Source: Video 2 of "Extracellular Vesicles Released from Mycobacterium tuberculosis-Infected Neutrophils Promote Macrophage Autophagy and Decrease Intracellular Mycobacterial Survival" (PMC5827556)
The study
The authors collect extracellular vesicles (EVs) released by human blood neutrophils that were left unstimulated or stimulated with PMA (a chemical activator), fMLF (a bacterial-type peptide) or Mycobacterium tuberculosis. They compare the vesicles physically and test their effects on macrophages from the same donor.

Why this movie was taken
It is one of four nanoparticle tracking analysis recordings, one per condition. This one is the PMA condition (10 nM PMA, EVs produced over 30 min). EVs were concentrated from the culture supernatant by sequential centrifugation and ultracentrifugation, resuspended in 0.2 µm-filtered PBS and recorded on a NanoSight NS300. No cells are in view: the bright spots on the dark background are particles in suspension. No fluorescent marker is mentioned for this assay. Single greyscale panel; about 10 s of Brownian movement, 240 frames. No scale bar or printed clock.

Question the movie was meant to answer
How many particles are in the preparation, and how do they differ in appearance and movement?

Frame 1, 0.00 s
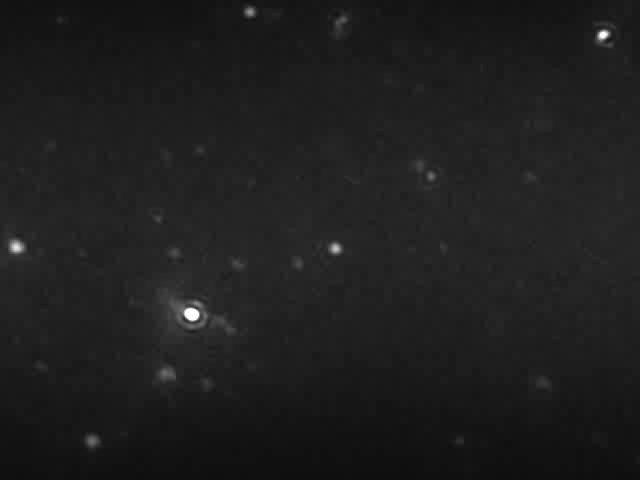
The particles in suspension are a preparation of vesicles that human neutrophils released during 30 min with PMA, now separated from the cells. PMA mimics diacylglycerol and switches on protein kinase C directly, bypassing surface receptors; in neutrophils this is known to drive the oxidative burst and degranulation. Neutrophil EVs include ectosomes, which bud from the plasma membrane, and smaller exosomes, released when multivesicular bodies fuse with it. Both can carry membrane proteins and granule cargo to macrophages.

In PBS the vesicles have no motility of their own. Water molecules jostle them, and smaller particles diffuse faster, so the recording will probe size through movement and abundance through counts.

At the start the population is sparse and mixed: roughly half a dozen strong scatterers lie among some twenty or more faint ones, well separated for the most part. Scattering rises steeply with size, so the saturated particle in the lower left half, by far the strongest, is probably a large vesicle or an aggregate, though its rings are diffraction and do not show its membrane. A second ringed scatterer near the upper edge also saturates, over a much smaller area. The faint material beside the strongest particle could be attached or just small neighbours. Dim particles may be small vesicles or lie out of focus, and without a marker, protein aggregates or lipoproteins cannot be excluded. One frame cannot yet show mobility.

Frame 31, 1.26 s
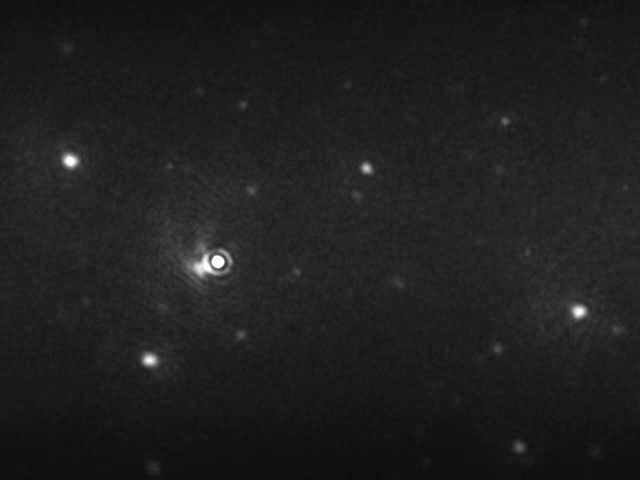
The vesicles are being carried by slow flow of the PBS while thermal collisions scatter them individually. Most tracked particles drift together upward and somewhat to the right, so this shared displacement is liquid movement, with no sign of motility. Diffusion, the size-dependent part, lies in the deviations: small faint particles stray from the common path. The saturated particle travels only about two-thirds as far as other strong scatterers, perhaps because it lies in slower liquid at another depth; size alone would slow its diffusion, not its transport.

A dim particle below the saturated one flares to saturation within about 0.1 s, the main jump taking only 0.04 s, then dims and flares repeatedly as it closes in until their images overlap. This could be chance alignment at different depths; binding would require them to keep moving together. The small faint particle on the other side moves away, which argues against attachment. The bright particle at lower left also flickers several-fold, without a close neighbour. Drift in depth is too slow for such jumps; an irregular body turning in the light is more likely. A dim particle on the far right instead brightens steadily over about a second, as expected of one entering better light or focus. Faintness alone therefore does not mark a small vesicle. Particles leave at the top as others enter below, keeping the population sparse and mixed.

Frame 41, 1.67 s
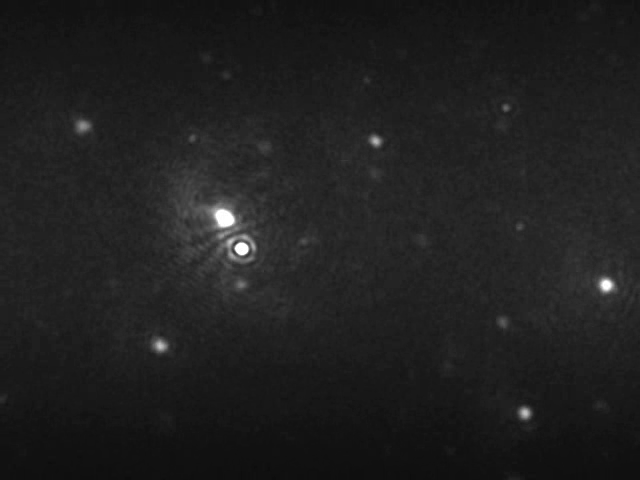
The two brightest scatterers separate, so their overlap was an encounter without stable binding. The neighbour slides around the saturated particle's flank while their images merge, then pulls ahead with the drift until a clear gap opens. Its net displacement is about twice the saturated particle's, which again rises less than most, while a faint particle below catches up with it. The saturated particle is not alone in this: the bright particle at lower left rises about as little and covers even less ground overall. Over 0.4 s, Brownian steps alone can account for much of such a difference, though slower liquid at another depth remains possible; size alone would slow diffusion, not transport by flow.

The escaping neighbour flares, fades to a dim smudge and flares again within about 0.3 s. That is too fast for any change in its size; it probably tumbles as an irregular aggregate or vesicle cluster, or has its scattered light interfere with that of the saturated particle. Two well-separated bright particles on the left also dim: the lower one drops abruptly and recovers fully within about 0.2 s, while the upper one fades and stays dimmer. Proximity therefore cannot explain all the flicker. Brightness is a weak guide to vesicle size here. The population remains sparse and mixed.

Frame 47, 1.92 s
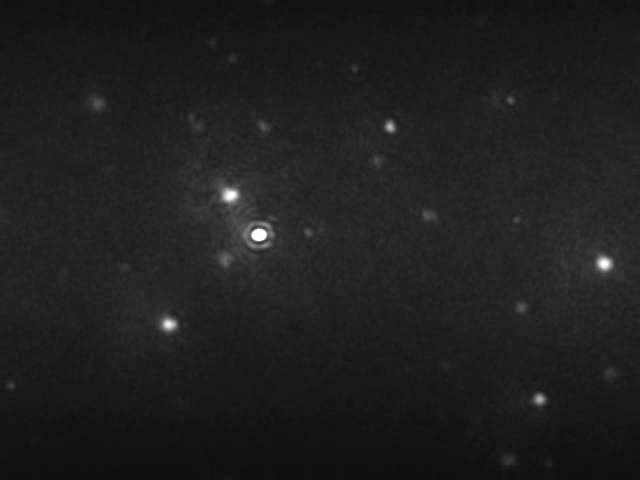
The drift persists while diffusion pulls close neighbours apart, so the cluster around the saturated particle is not held together. Its bright partner moves almost straight up while the saturated particle heads diagonally, widening their gap by about a third. The faint particle below moves against the rightward component of the drift and passes on the left instead of following, as expected of an unbound particle taking random Brownian steps.

The saturated particle now keeps pace with the other strong scatterers, so its earlier lag was not a fixed property of a large particle; chance steps or a change in depth are likelier.

The isolated bright particle at lower left dims, flares, dims and recovers within 0.25 s, without a close neighbour. An irregular vesicle cluster or aggregate several hundred nanometres across would tumble on roughly this timescale, whereas a small vesicle would rotate too fast to resolve. The upper-left particle instead stays dim and diffuse, probably because it is leaving focus.

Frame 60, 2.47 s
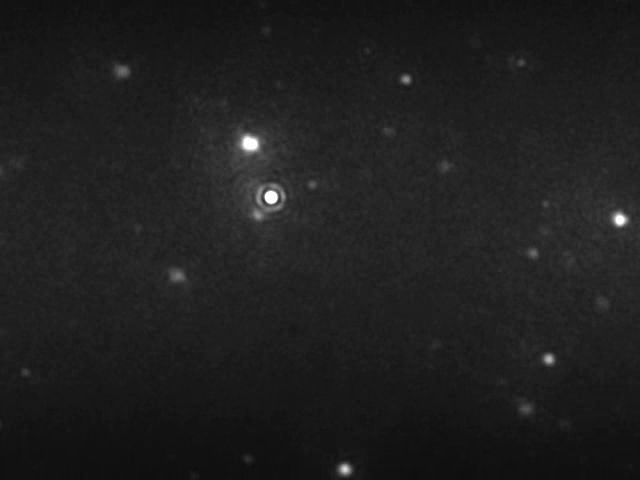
The flow keeps replacing the vesicles under observation, while diffusion brings unbound neighbours together as readily as it parts them. The faint particle that had been falling to the left of the saturated one gains on it steadily, moving rightward more than twice as far as its neighbour, until their separation has halved; for the last 0.3 s or so it stays alongside. Binding is possible, but its offset still shifts, so a chance encounter is just as likely. The bright partner keeps separating.

That partner dims, flares, dims and flares again while the saturated particle stays steady. The lower-left particle flickers too without a close neighbour, so interference with a neighbour's light is not required; tumbling of irregular vesicle clusters or aggregates remains plausible.

The upper-left particle becomes brighter and more compact again, so my suggestion that it was leaving focus was premature. A strong scatterer enters from below, showing that large vesicles or aggregates recur in this sample, though they remain few.

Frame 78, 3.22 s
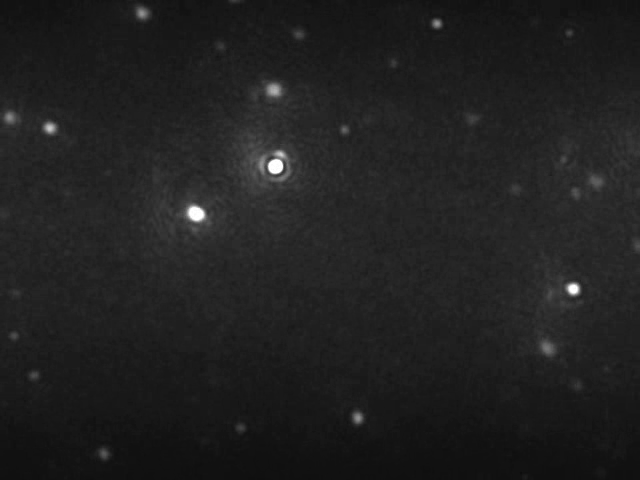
The flow carries the vesicles past the saturated particle, exposing its close companion as a chance encounter. The saturated particle advances only about half as far as most others, while the faint particle below disappears into its glare and a spot of similar brightness emerges above. If it is the same particle, its displacement matches the common drift, as expected for an unbound vesicle. The bright partner continues to separate too.

The saturated particle's lag has returned and lasts throughout this interval, so chance steps, which I favoured earlier, now look less likely; slower liquid at another depth, perhaps near a chamber wall, fits better.

The strong scatterer from below also dims and flares, out of step with the lower-left particle, which is brightest just as the partner fades. Shared illumination cannot explain this; independently tumbling irregular clusters or aggregates could, though changes in depth remain possible. Two particles arriving from the left brighten as well, but the population stays sparse.

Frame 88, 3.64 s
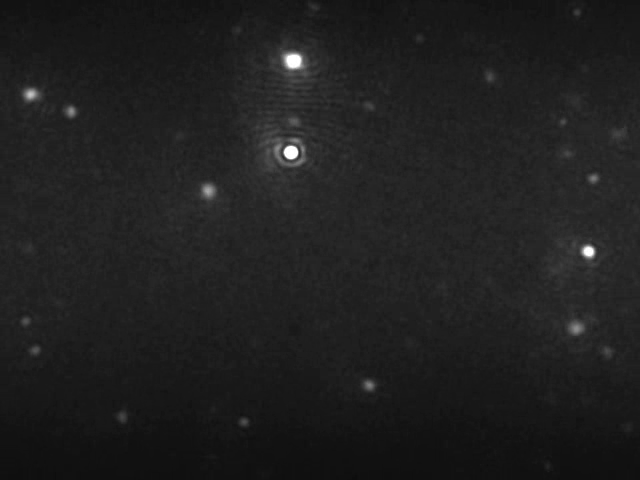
The faint companion of the saturated particle now leaves it, confirming an encounter between unbound particles. It climbs out of the rings with roughly the common drift, about doubling its separation, while the saturated particle advances only about two-thirds as far as most others. That lag is smaller than before and falls early: the particle first drifts mainly sideways, then rises.

A faint particle near the bottom almost stalls while its neighbours travel several times farther. A slow path is therefore not peculiar to large vesicles or aggregates; slower liquid at its depth or opposing Brownian steps could explain it.

The strong scatterers still flicker independently. The bright partner brightens three times, the one on the right dims for a moment and recovers, and the lower-left one alternates between saturated and dim, ending dim. Changes over roughly 0.1 s remain compatible with tumbling clusters a few hundred nanometres across. Interference fringes, seen since the partner broke free of the saturated particle, still link the two optically, so mixed light could add to the partner's flicker without any physical contact.

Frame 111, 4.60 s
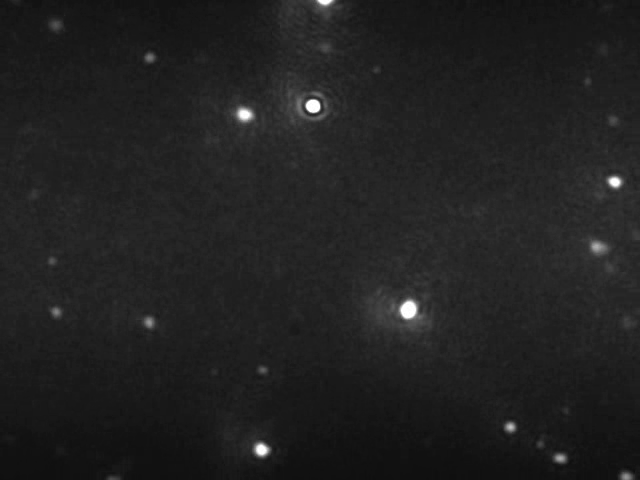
The strong scatterer at bottom centre now gives the clearest evidence for a tumbling vesicle cluster or aggregate. As it drifts, its image dims and stretches sideways, brightens along a diagonal, flattens again, then becomes upright and nearly two-lobed before rounding up, all within about 0.8 s. Its parts travel together throughout, so chance overlap of free particles is unlikely. Rotation of an elongated body would change both image shape and scattering, though blur and saturation prevent a size measurement. Whether vesicles clumped before or during ultracentrifugation, or non-vesicular material is involved, remains unknown.

The flow continues up and right. The saturated particle covers about two-thirds of the distance of the other strong scatterers, so its faint former companion and bright partner both pull ahead, the partner reaching the upper edge. The flickering lower-left particle closes in as it catches up. Particles on the left differ more than twofold in displacement, consistent with diffusion or different flow depths. Several bright particles enter from below, making strong scatterers more frequent than my earlier "few" suggested.

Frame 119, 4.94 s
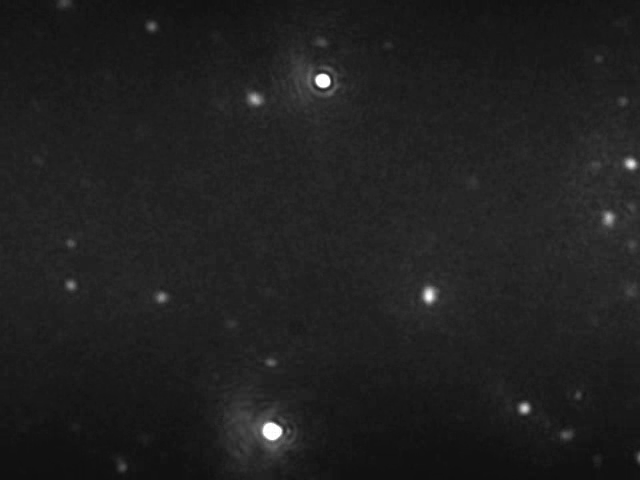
The central-right scatterer, the probable cluster or aggregate I described tumbling earlier, keeps changing orientation while drifting as one body. It goes from saturated to dim, flares, almost vanishes and flares again, then its image turns from flattened to upright between consecutive recordings, about 0.04 s apart. Brownian rotation of an irregular body a few hundred nanometres across could be that fast, although interference between its parts may exaggerate the apparent turn. The strong scatterer near the bottom flickers too, ending saturated, and the one beside the saturated particle dims and recovers repeatedly. The saturated particle stays steady, so it is probably more symmetric or a single compact body, although saturation would hide small fluctuations.

The saturated particle now travels at least as far as most neighbours, so the flickering one that had been catching up no longer gains on it and their gap stays constant. Its lag was therefore not lasting; it may have moved to a depth with faster flow, or chance steps now favour it. Its former companion almost stalls above it, so the gap narrows by about a third, without evidence of binding.

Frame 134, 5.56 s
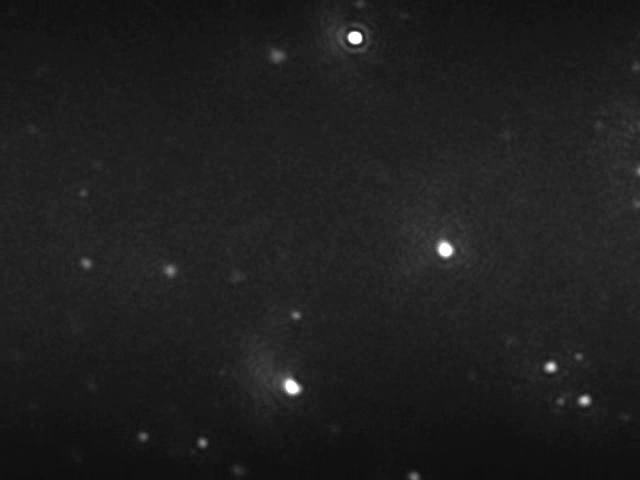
Two strong scatterers, the central-right one and the bright one near the bottom, flicker out of step, so each probably tumbles independently as an irregular vesicle cluster or aggregate. The central-right body flares, elongates diagonally, dims, then saturates again within about 0.4 s; the lower one brightens as the first dims and weakens as it recovers. Shared illumination cannot explain this. The strong scatterer left of the saturated particle nearly vanishes for a single recording, about 0.04 s, and returns saturated. A weaker particle at mid-left also nearly vanishes and reappears, so flicker is not confined to the brightest class and could make a particle briefly undetectable during counting.

Flow now carries the saturated particle, both tumbling bodies and several faint particles over similar distances, weakening any link between size and lag. Two mid-left particles advance only about half as far, while two fainter ones nearby keep pace; different depths or opposing Brownian steps could explain this. The saturated particle's former companion moves along at nearly constant distance, but the common drift suffices without binding. More particles enter below, and the population stays sparse.

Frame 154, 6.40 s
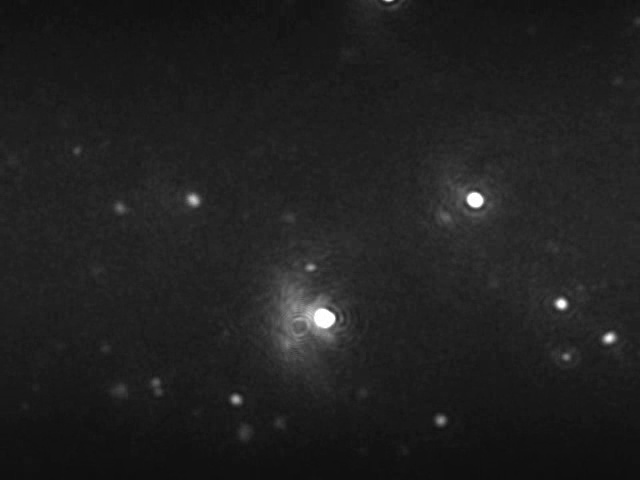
Several strong scatterers behave like irregular vesicle clusters or aggregates whose scattering depends on how they are turned. The bright body near the bottom dims almost to nothing and stretches, then recovers. At 6.03 s it throws a broad one-sided glare for a single recording, about 0.04 s, loses it at once, and builds up to a second, similar glare by the end. Peaks this brief cannot come from drift into stronger light or a better depth; a passing orientation that sends much light toward the detector is more likely, although a slower rise in illumination may underlie the later peaks. The small ring in its glare is probably optical, not a vesicle.

The body at lower right dims and smears sideways for about 0.4 s, at moments resolving into two lobes side by side, then becomes compact and bright while its close neighbour stays steady, as expected of an elongated cluster turning. A weaker lower-left particle stretches, rounds up and ends as two adjacent spots: a tumbling pair, or two free vesicles separating. Clumping could come from pelleting or adhesive vesicle membranes, but these frames cannot tell.

The steady saturated particle reaches the top edge, leaving with the flow.

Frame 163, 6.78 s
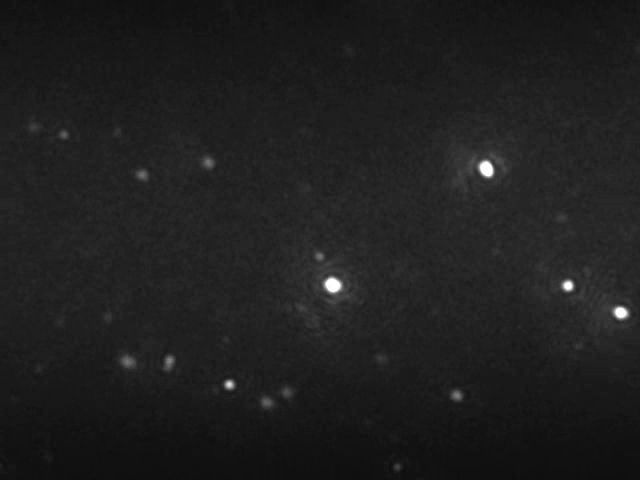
The strong scatterers are turning as single, irregular bodies, probably vesicle clusters or aggregates. The bright body near the centre loses its broad glare within about 0.04 s, dims further, then largely recovers by the end with brief flares on the way. That collapse is far too quick for drift out of the light, so orientation probably produced the peak. The central-right body stretches sideways, shrinks to a dim spot, then saturates again with its long axis nearly upright.

The lower-left pair merges, lies sideways, then ends upright and elongated while drifting as one unit. This favours a tumbling doublet over the two free vesicles I left open, although 0.4 s cannot prove binding.

Free particles still follow individual paths: a faint one above the bright body covers under half that body's distance, and a lower-left one strays leftward against the drift. The saturated particle has gone, leaving a sparse, mixed population.

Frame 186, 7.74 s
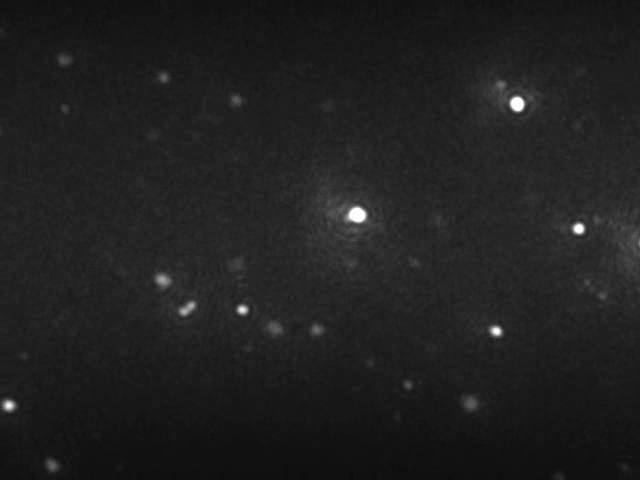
The lower-left doublet now gives the best case for a bound vesicle pair or aggregate. While drifting as one unit it rounds up, dims, splits into two diagonal lobes, closes into a bright spot and shows two lobes again by the end. Having lasted about a second since my last note, it is hard to explain as two free particles. Lobes far enough apart to resolve would imply a body larger than the few hundred nanometres I suggested for other clusters, unless interference exaggerates the split.

The central-right body nearly disappears twice and recovers, while the central one collapses once and dips again. A compact scatterer to their right stays steady, which favours tumbling over shared illumination. Dimming exposes a faint companion beside the central-right body, otherwise partly hidden by glare; it drifts from below-left to above-left at a changing distance, so it is probably unbound. The central body overtakes its own faint neighbour, which vanishes into its glare. Strong scatterers could thus hide small vesicles from counting.

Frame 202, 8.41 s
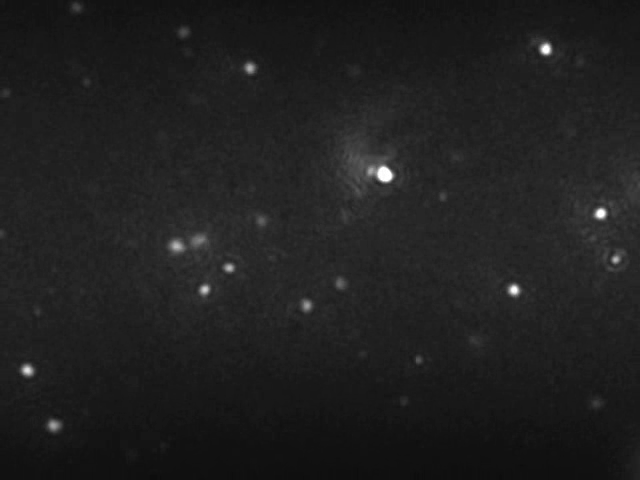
The central scatterer now has a small companion that could be a loosely bound vesicle, though an unbound fellow traveller is still possible. Each time the glare weakens, the faint spot is seen at a nearly constant short distance on the body's left, shifting from slightly below to slightly above over about 0.5 s. Meanwhile the body dims, flares, dims and flares again. A rigidly attached lobe should swing round as the body tumbles, so this modest shift argues against rigid attachment, unless rotation is mainly about another axis.

The lower-left doublet remains one unit, changing from two lobes through dim, elongated images to a compact spot, which strengthens the bound-pair reading. The compact bright particle beside it instead steps leftward against the drift, as a free particle can, and closes in on it.

Next to another lower-left particle, a diffuse one emerges within about 0.3 s, probably entering the focal or illuminated depth. Vesicles therefore enter the count through depth as well as from the edges.

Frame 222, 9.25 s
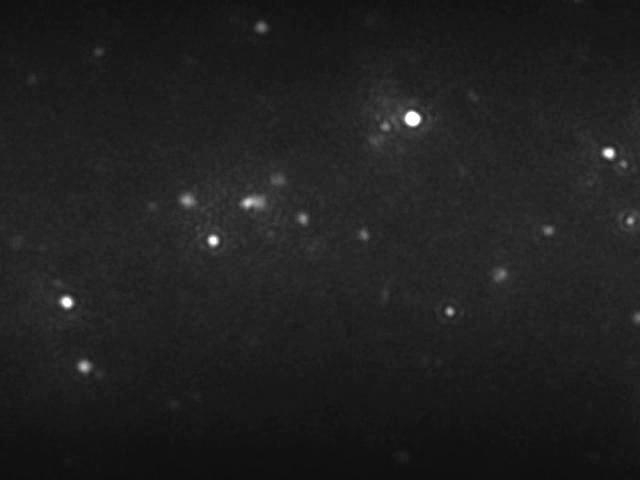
The central scatterer's small companion now looks unbound, so loose binding, which I left open last time, is unlikely. It vanishes into the glare, then a spot of similar size reappears below and moves out to the left until its gap is about twice as wide as before. If it is the same particle, a tether could let it drift outward, but diffusion explains this without one. A second, more diffuse particle farther below-left does the opposite, closing in until the two lie almost side by side; the two are resolved at the same time, so they are separate vesicles or small aggregates.

The diffuse vesicle or small aggregate that emerged at lower left steps rightward, merges with the image of a brighter neighbour and ends on its far side, almost touching. Contact is possible, but less than half a second together cannot distinguish binding from chance alignment.

The lower-left doublet stays one unit, dimming into two diagonal lobes before becoming compact and bright, which further supports a bound pair. The lower-right scatterer flickers repeatedly, its image turning from upright to sideways while the compact body above it stays steady, again favouring tumbling of an irregular cluster. The sample thus probably contains both free vesicles and clusters, so counted particles need not be single vesicles.

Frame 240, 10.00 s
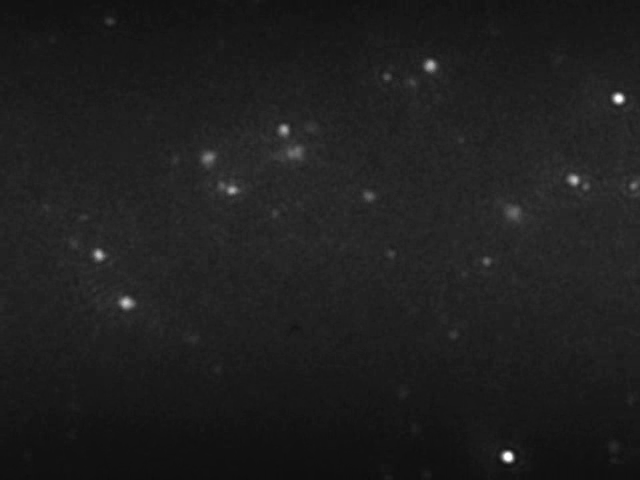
The diffuse particle at lower left separates from its brighter neighbour within about 0.4 s, so their contact was probably a chance encounter. The brighter one pulls ahead and upward, while the diffuse one falls behind and fades, probably leaving the focal depth. By contrast, the nearby doublet dims, opens into two diagonal lobes, becomes more upright, then lies almost sideways with unequal lobes. Its parts turn and drift together, strengthening the case for a bound vesicle pair or aggregate.

The two faint particles below-left of the central scatterer cross paths: their images merge, part, merge again and end well apart, while both stay clear of the central body. They therefore move independently of it and of each other, although after the merging I cannot say which is which. The lower-right body flares, fades for about 0.25 s and partly recovers beside a steady neighbour, again suggesting tumbling.

Another strong scatterer enters below. The PMA preparation remains sparse and mixed, but flicker, glare and clumping mean counted spots need not equal vesicles.

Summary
Vesicles that PMA-stimulated neutrophils shed during 30 min are studied here after isolation, so release and its signalling are not seen. In PBS they move passively: slow flow carries most of them up and somewhat to the right (clear by 1.26 s), while thermal collisions scatter them individually. The population stays sparse and mixed, with a minority of strong scatterers among many faint ones, though flow keeps replacing its members.

One steady, saturated particle crosses the chamber and leaves after 6.40 s. Its bright partner separates from 1.67 s and a faint companion passes it by 3.64 s, so these were encounters without stable binding. By 4.60 s it had risen only about two-thirds as far as other strong scatterers, more than chance steps readily explain, then it kept pace; a change in depth within the flow fits best. Its random steps are as large as those of most other strong scatterers, so being brightest does not make it clearly the largest.

Other strong scatterers flicker from the first 0.1 s and change image shape, most clearly at 3.64–4.94 s and 5.56–6.78 s, probably as irregular clusters tumble. A lower-left doublet turns and drifts as one unit from 6.40 to 10.00 s, probably a bound pair.

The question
The movie answers partly. Roughly two to three dozen particles are detectable at once throughout, but without the observed volume and dilution this gives no concentration. Particles range from barely detectable to saturated; some are steady, some flicker, and one is repeatedly two-lobed (6.78, 7.74, 10.00 s). All share the drift, and what remains behaves as diffusion: squared displacement grows in proportion to time, and neighbours step independently. Size cannot be read by eye, because depth, orientation, glare and flow alter brightness and displacement. Drift-corrected tracks with a known scale could estimate it.

In the companion recordings, the same detection finds about as many particles without stimulus, slightly fewer with fMLF and about three times as many or more with M. tuberculosis. PMA therefore shows no visible excess over unstimulated cells, but this is one field per condition, with unknown dilution and unequal backgrounds.

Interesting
First, the doublet (6.40–10.00 s) and tumbling bodies may be vesicle clusters, so one count could represent several vesicles and deliver a larger load to a macrophage. Tracking analysis is known not to distinguish EV aggregates from large EVs (PMC3760643). Up to about 8.7 s the doublet's squared random steps are about half to two-thirds those of most strong scatterers, as a larger body's should be, though the track is short. I am fairly confident of the doublet, less of the others, and their vesicle identity is unproven. Flicker of similar strength occurs in the unstimulated recording, so it is not a mark of PMA. Cryo-electron microscopy, detergent lysis and membrane dye could test this.

Second, the encounters that could be followed to their end separated (1.67, 3.64, 10.00 s). Clumping may therefore predate recording, perhaps during release or pelleting. This is tentative, as depth is unknown and the encounters few. Comparing size-exclusion chromatography with ultracentrifugation, with and without integrin blockade, would help.

Third, the steady saturated particle and flickering strong scatterers diffuse alike but may differ in structure: a compact vesicle versus irregular aggregates, possibly with DNA or granule protein. This is speculative, and saturation could hide flicker in the steady one. DNase treatment, and labels for membrane, DNA and myeloperoxidase on the same particles, could separate them.

